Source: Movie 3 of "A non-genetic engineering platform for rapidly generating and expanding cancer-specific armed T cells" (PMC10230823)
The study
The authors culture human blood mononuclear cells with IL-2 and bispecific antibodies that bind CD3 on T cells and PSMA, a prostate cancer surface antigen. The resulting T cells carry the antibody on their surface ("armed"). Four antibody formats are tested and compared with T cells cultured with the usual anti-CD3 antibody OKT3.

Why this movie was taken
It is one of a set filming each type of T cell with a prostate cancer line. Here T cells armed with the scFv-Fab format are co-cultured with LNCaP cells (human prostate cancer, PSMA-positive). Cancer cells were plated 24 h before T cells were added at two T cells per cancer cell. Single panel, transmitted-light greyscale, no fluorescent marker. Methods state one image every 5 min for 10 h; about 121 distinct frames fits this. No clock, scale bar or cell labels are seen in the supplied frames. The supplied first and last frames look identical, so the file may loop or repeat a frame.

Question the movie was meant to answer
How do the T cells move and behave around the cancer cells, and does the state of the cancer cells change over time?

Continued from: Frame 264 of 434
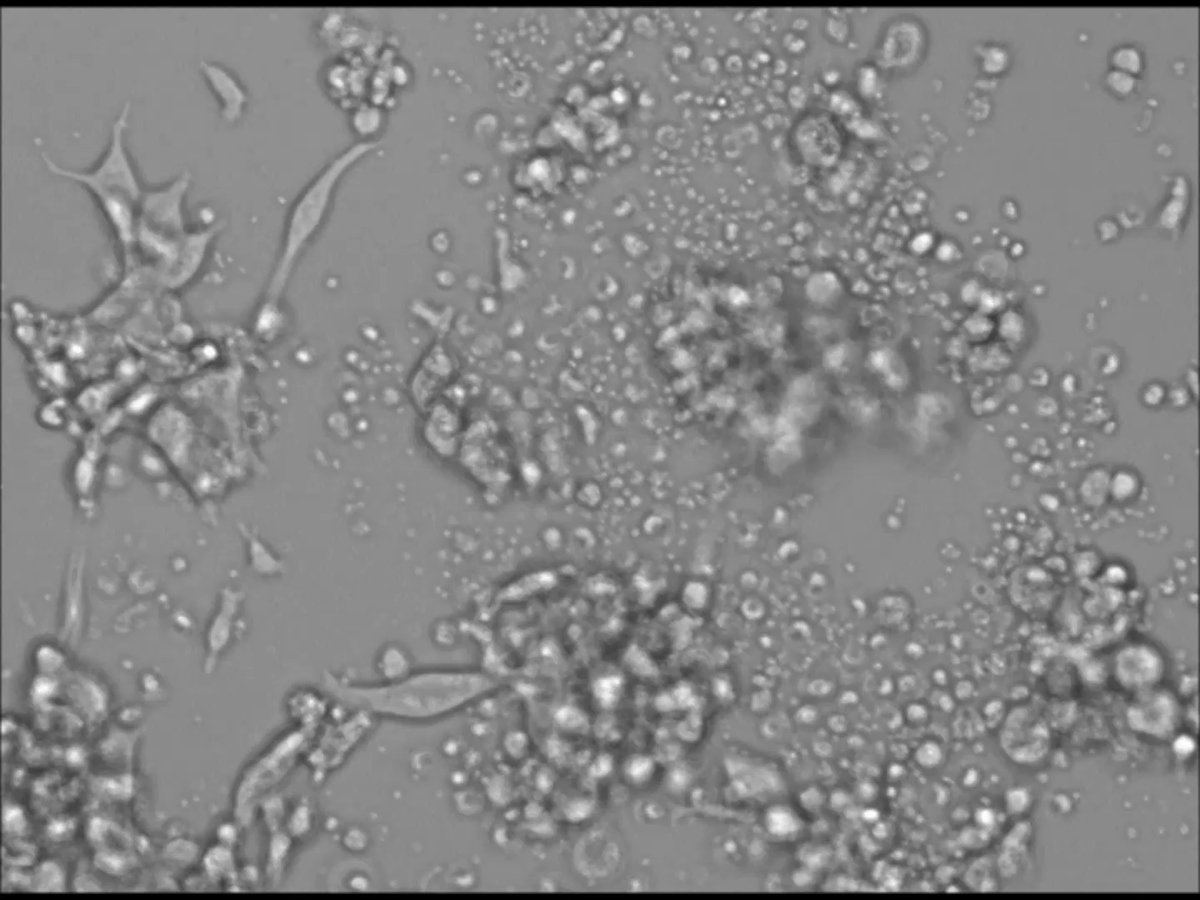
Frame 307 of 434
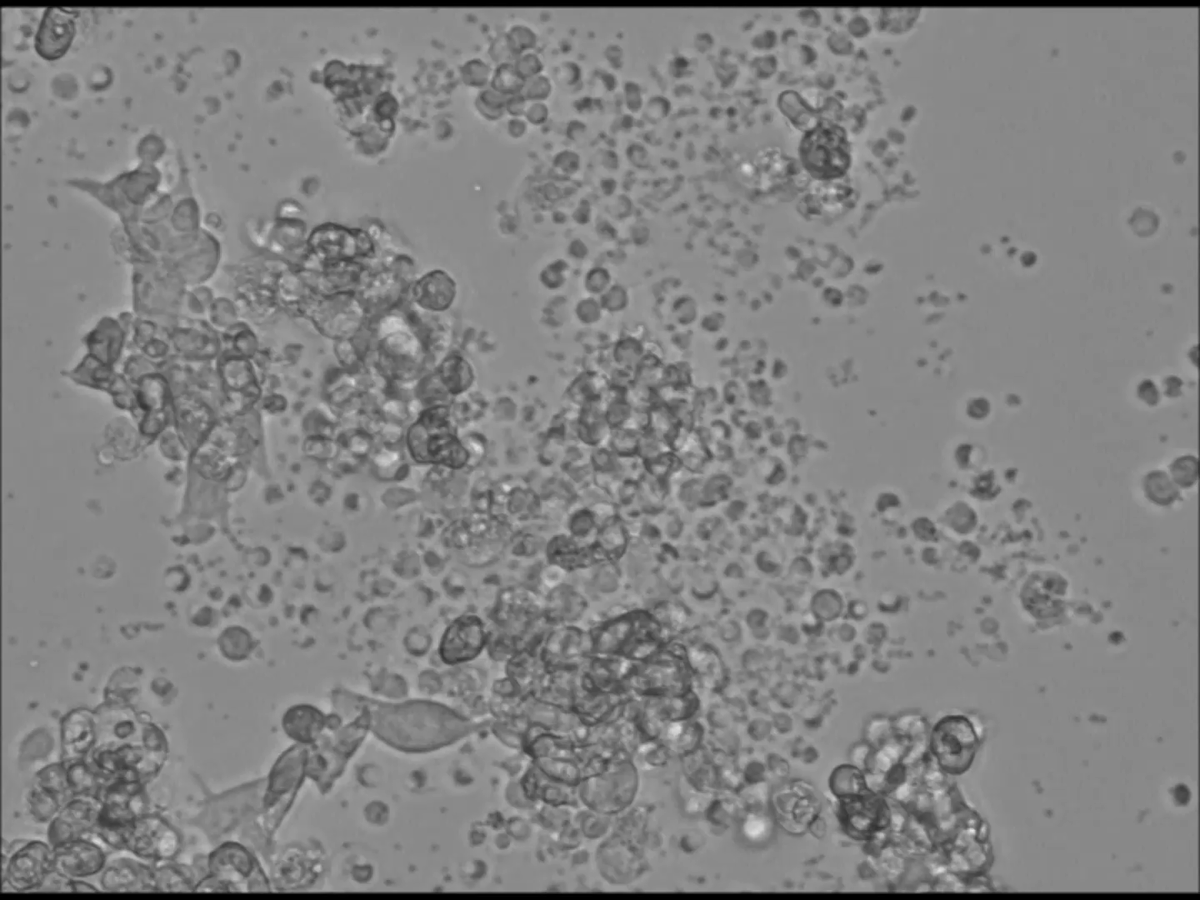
The T cell aggregates are being remodelled by splitting and docking while LNCaP cells keep losing adhesion. Over roughly an hour, the drifting heap swings back onto the central knot, leaves a separate rounded cluster beside it, then moves against the left sheet. The knot does not stay behind: its dark, elongated cells ride along the heap's lower edge, so it too has come off the dish. Loose cells also shift away from the right, so fluid flow probably contributes; these swings should not be read as T cell homing. T cell–T cell and antibody-mediated adhesion may still hold the masses together.

One LNCaP cell on the lower mass probably shows injury: it shortens from a spindle to a lozenge, then to a compact oval. The strand joining the left sheet to the aggregate below thins and disappears midway. That sheet becomes narrower, and its neighbouring spindle is lost as the heap arrives, through retraction, detachment or burial.

The lower mass stays in place, and the lens-shaped LNCaP cell tethered to it remains spread, so some anchorage survives. Sharper focus also reveals many intact outlines, so rounding and packing do not establish death.

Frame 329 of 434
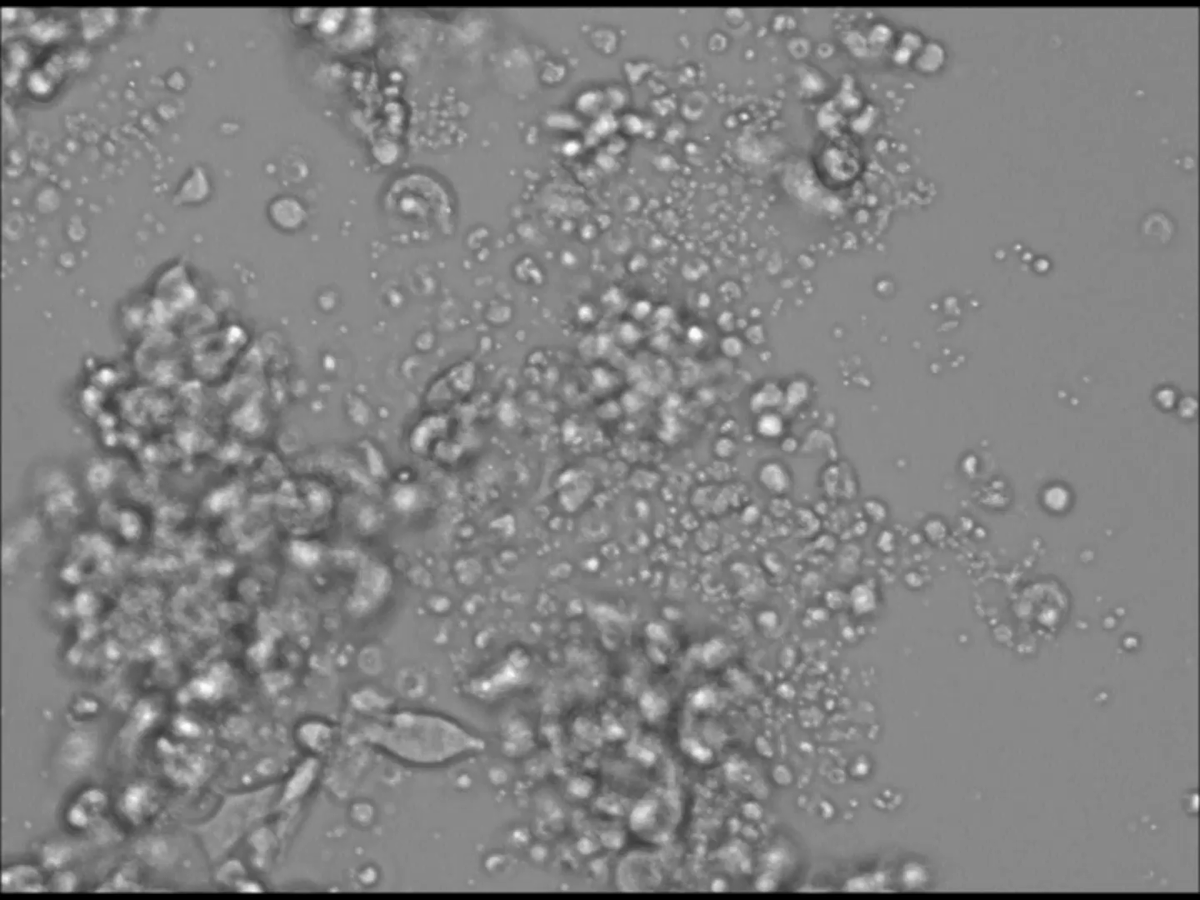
The left LNCaP sheet is now losing most of its anchorage and rounding up. Its lower foot stays spread with tapering processes at first, then disappears within about 5 min, leaving a compact ball with a shortening upper point. The heap swings from beside the sheet to below it in that same step, so it may have pulled the foot free. T cell injury to adhesion probably prepared this, but the order cannot prove it.

A second multicellular mass then drifts in from the left edge and presses into the heap, and by the end the two masses and the balled sheet form a nearly continuous aggregate. The lower-right aggregate meanwhile slides almost out of view. Masses moving in different directions fit eddying fluid better than T cell attraction, though sticky surfaces may hold them once they meet.

The lens-shaped LNCaP cell and its spindle neighbours stay spread throughout, so killing or detachment remains incomplete. But the fine process tying the lens-shaped cell to the lower mass thins, and by the end its tip looks blunt and free, so it is losing its neighbours before its own grip. Brightness changes again follow focus, not death.

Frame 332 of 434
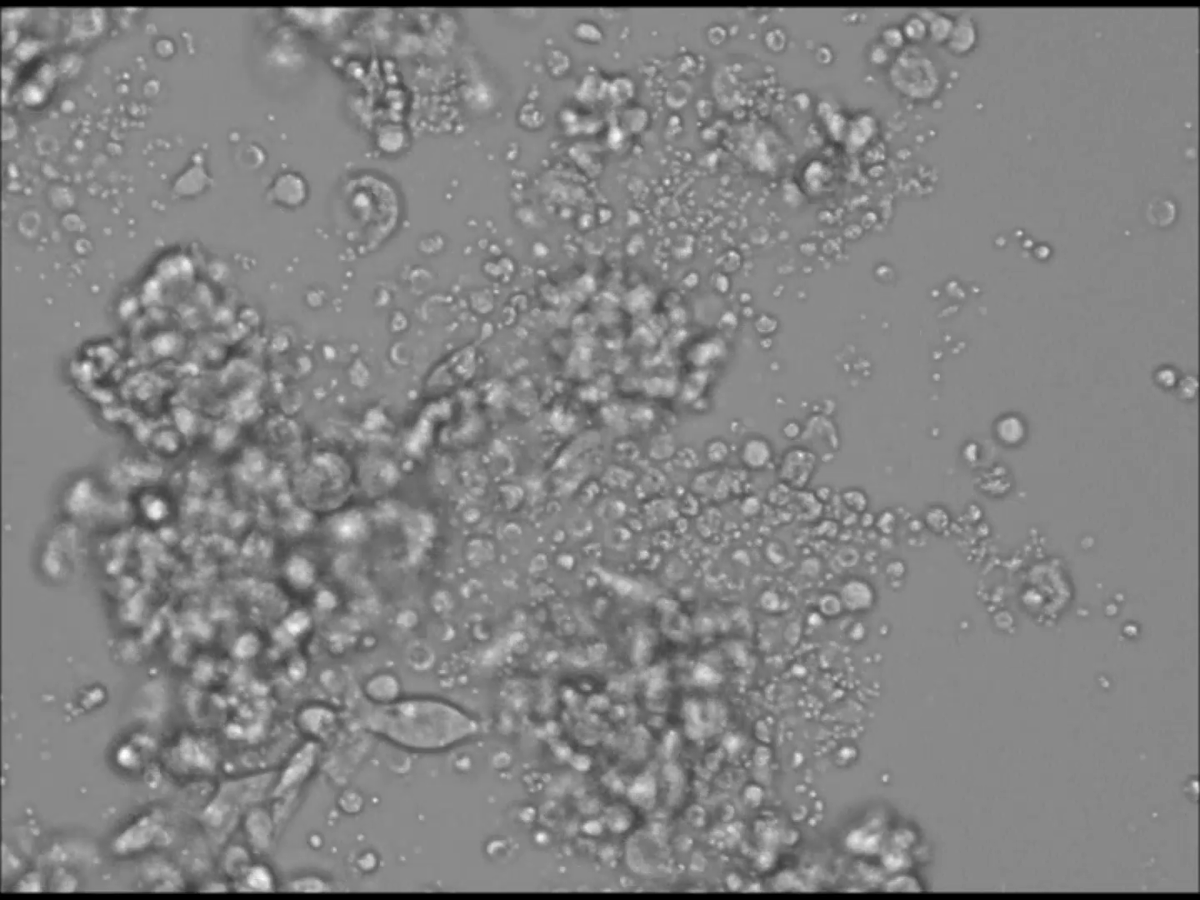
The left LNCaP sheet finishes rounding up, while the aggregates around it stay stuck together. In about 5 min, a single acquisition step, the short point at the top of the ball blunts into a rounded edge, so this sheet has probably lost its last visible spread process on that side. The heap and the mass that drifted in still touch the ball, which fits sticky cell–cell contacts, though their cells shift within the pile. A large round cell with a clear rim now shows at the heap's inner margin. It could be a swollen LNCaP cell, newly exposed or brought into focus.

The lower-right aggregate, which had nearly left view, moves partly back, supporting fluid-driven drift over directed migration.

A smooth, rounded cell now sits against the lens-shaped LNCaP cell where a less distinct body lay before. It could be a T cell in contact, but the LNCaP cell keeps its tapered, spread shape, as does its spindle neighbour, so no injury shows yet.

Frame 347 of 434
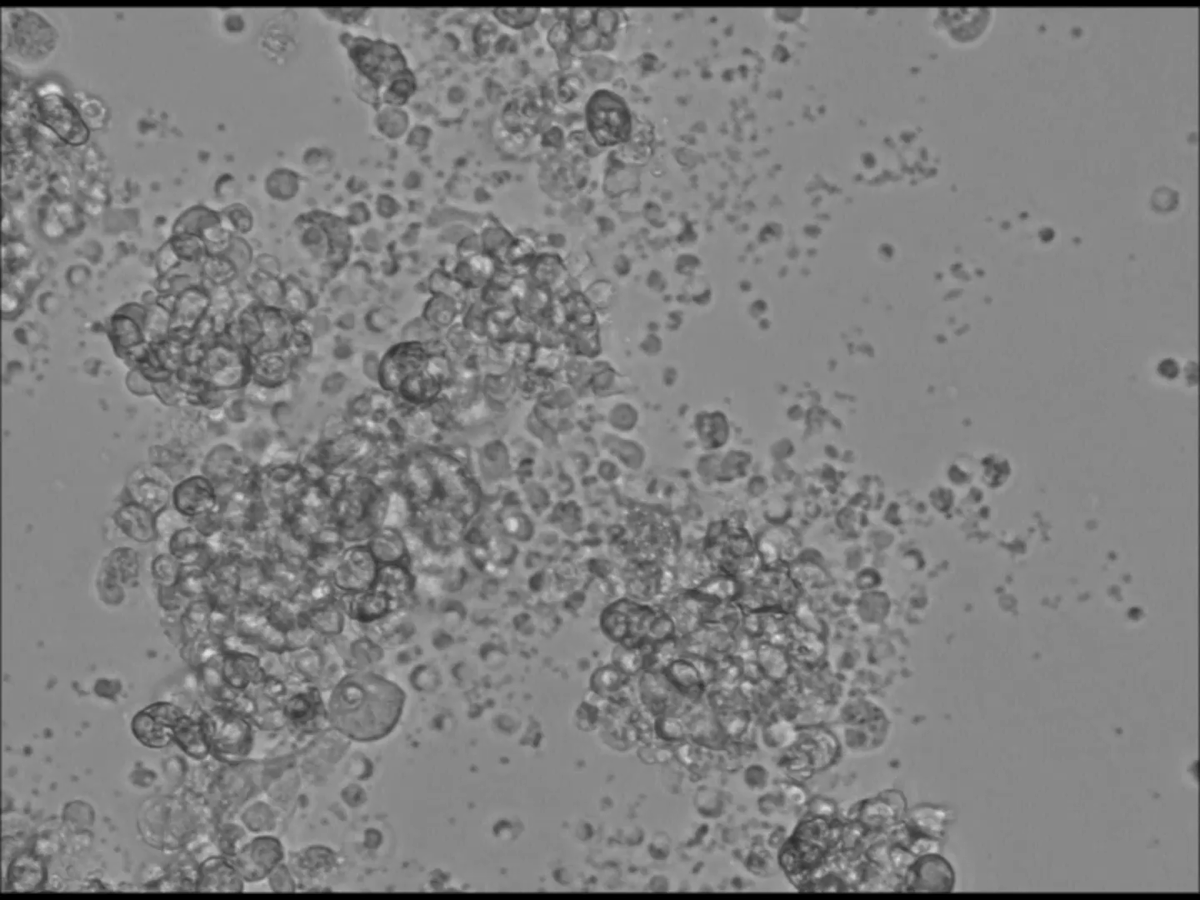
The lens-shaped LNCaP cell, one of the last well-spread targets and the remnant of the lower sheet's long process, abruptly gives way. It holds its tapered shape, then within one 5-min step it is replaced by a pale, rounded cell with a small ring-like vesicle on or in it and a blunt nub where a process was. It stays that way for the remaining 15 min or so. This fits lost adhesion with swelling, probably after membrane injury; mitotic rounding is less likely, as the cell is pale rather than dense. A probable T cell touched it beforehand, so my "no injury shows yet" no longer holds, though contact does not prove the cause. Focus shifts in the same step, but the cell was still tapered in an earlier sharp view, so the change of shape is real.

The neighbouring spindle persists for most of the interval but is not clear at the end. The dark, rounded bodies beside the central cluster come from refocusing, not fresh rounding.

That cluster, the rounded one that had split from the heap, drifts back toward it, and the lower mass looks more compact. Many packed cells keep smooth outlines, so aggregation is not uniform death.

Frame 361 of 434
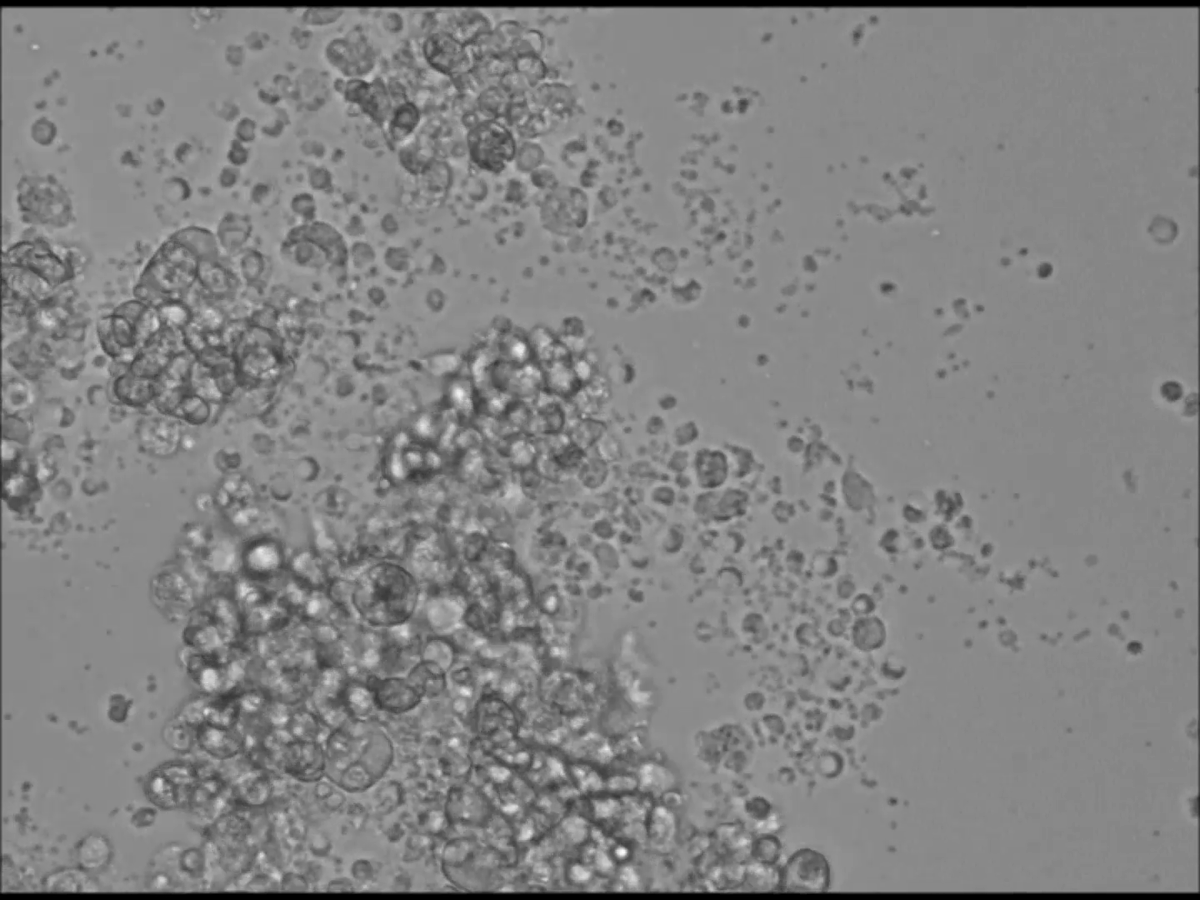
The lower LNCaP–T cell mass finally comes free of the dish and joins the heap, so the surviving anchorage I inferred earlier has failed. It holds its place at first, then within one 5-min step swings across the gap, and over the next 10 min or so the two masses become nearly continuous. Loose small cells and debris stay at its former site, so the mass moved as a linked body rather than by its T cells crawling. Weakened LNCaP adhesion probably let fluid drag carry it, and sticky surfaces then held the masses together. A pale wisp at its trailing edge may be torn membrane, matrix or released DNA.

The pale, formerly lens-shaped LNCaP cell loses its nub, becomes rounder and ends with larger clear compartments inside. That continuing vacuolation supports injury and argues further against mitosis, though its outline remains intact.

The brief brightening midway is focus. An angular body near the loose cells shifts position quickly, fitting a drifting detached cell or fragment.

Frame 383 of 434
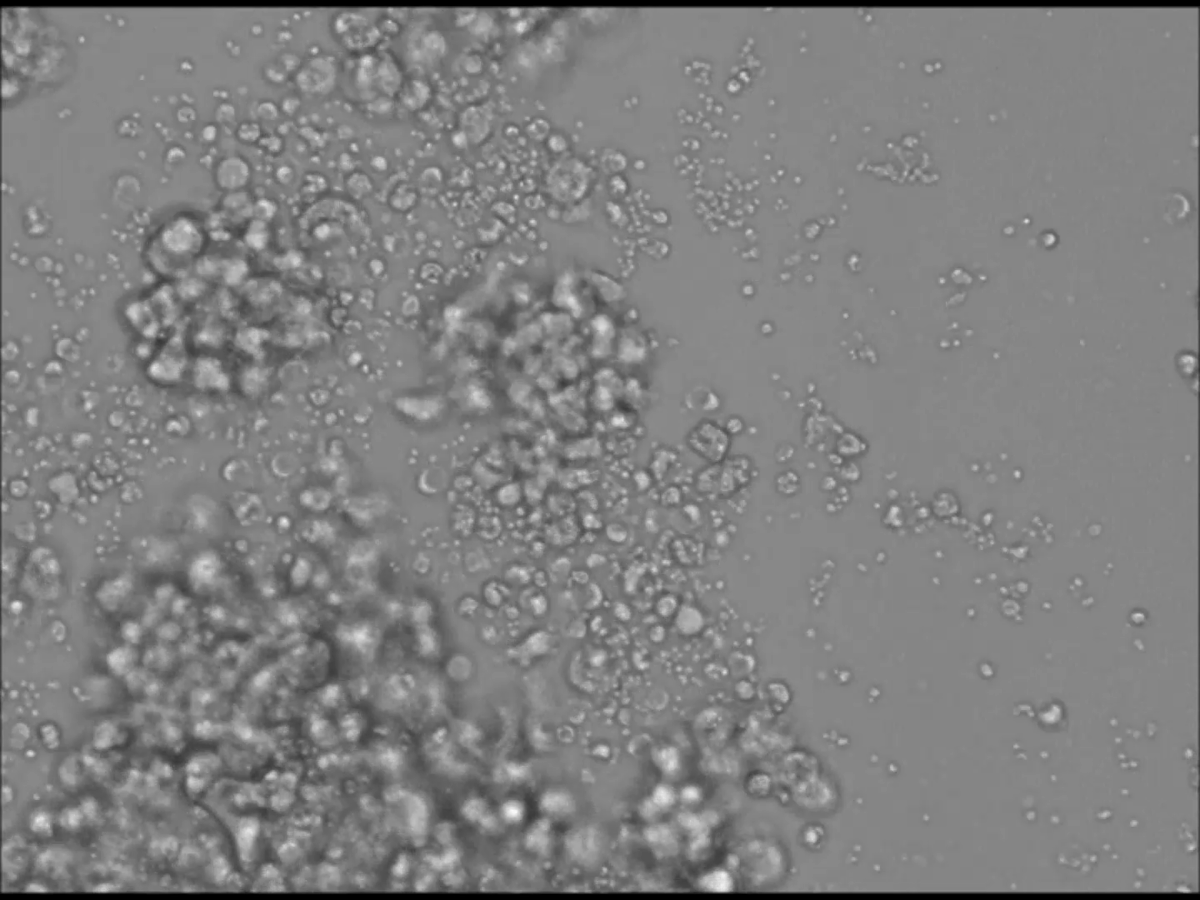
The LNCaP–T cell aggregates now behave as free-floating spheroids, with hardly a spread target cell left to anchor them. Over about 30 min, the heap and the lower mass stay joined, but the central cluster that had split from the heap loosens its contact again: it touches the heap for roughly the first half, then a gap opens and widens. Sticky contact between masses is therefore reversible. Thin strands along the heap's parting edge could be stretched membrane, matrix or released DNA. The left-edge and top masses also drift, while small cells and granular debris on the dish largely hold their places, so fluid still moves the masses.

The balled left sheet stays put, suggesting some residual attachment. The formerly lens-shaped LNCaP cell, now at the heap's lower edge, keeps a smooth, pale, round outline for about the first 15 min. Midway, within one step, a lumpy, granular body takes its place, probably from breakdown, though overlying T cells or the refocus in that step could add to the change. A dark, swollen cell higher in the heap keeps its outline until late, when blur hides it. The brighter granules reflect focus, not death.

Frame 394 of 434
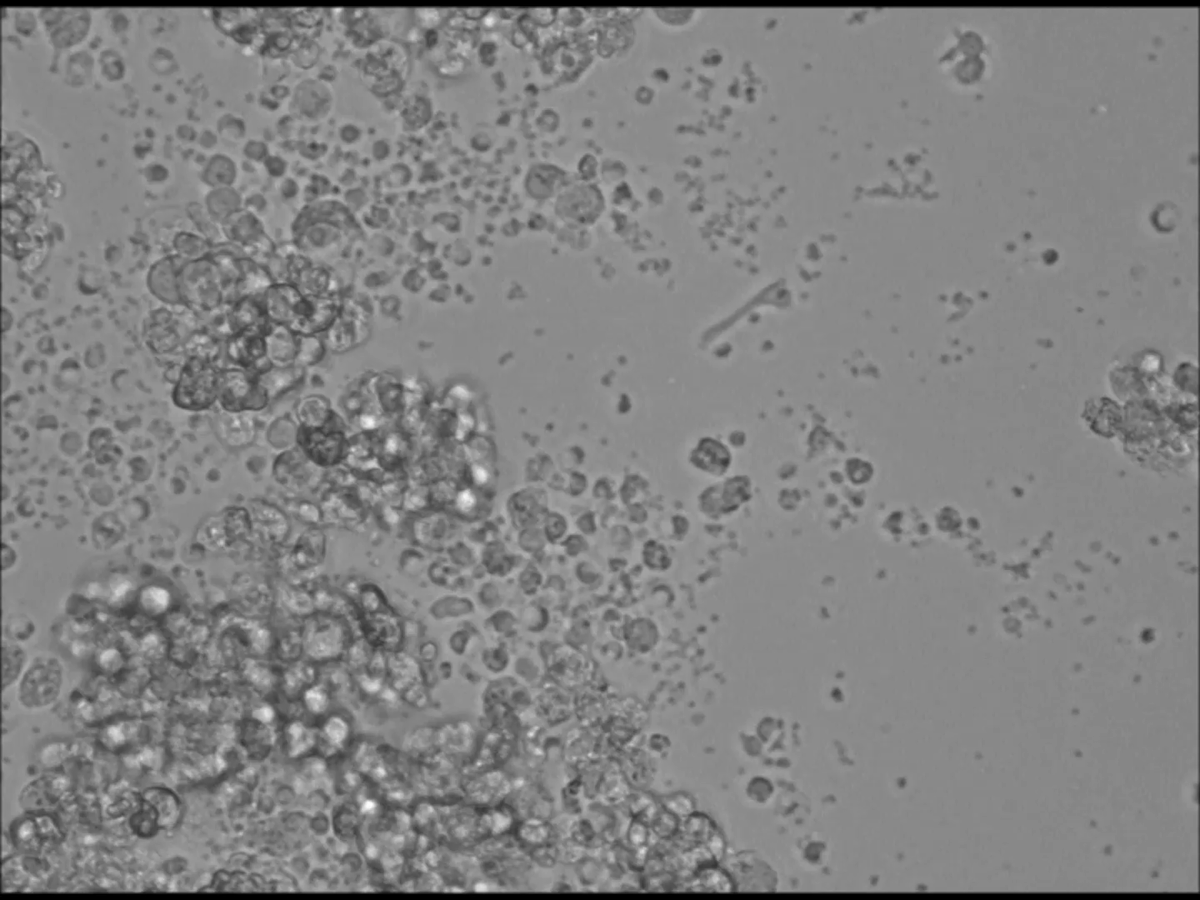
The LNCaP–T cell masses keep exchanging partners as loose spheroids. Over about 15 min, the central cluster first hardly moves, then slides as a compact body into the space between the heap and the balled left sheet, ending against or very near that sheet. A small cell cluster now lies between it and the heap. No spread LNCaP cell is left where it lay, fitting a mass that has been afloat since it split from the heap. Another aggregate enters at the right edge and the left-edge mass slides along it, fitting fluid drift rather than T cell homing.

An elongated body with one broader end appears beside the cluster, moves away and changes orientation. It is probably a detached LNCaP cell or fragment tumbling free, so a spindle outline alone no longer proves adhesion.

The formerly lens-shaped cell can no longer be picked out at the heap's lower edge. The dark, swollen cell that blur had hidden is sharp and smooth-walled again when focus returns, so it had not broken up then; later it is no longer discernible, and rupture, burial or rotation could explain that. Alternating brightness is focus, and many packed cells keep intact outlines.

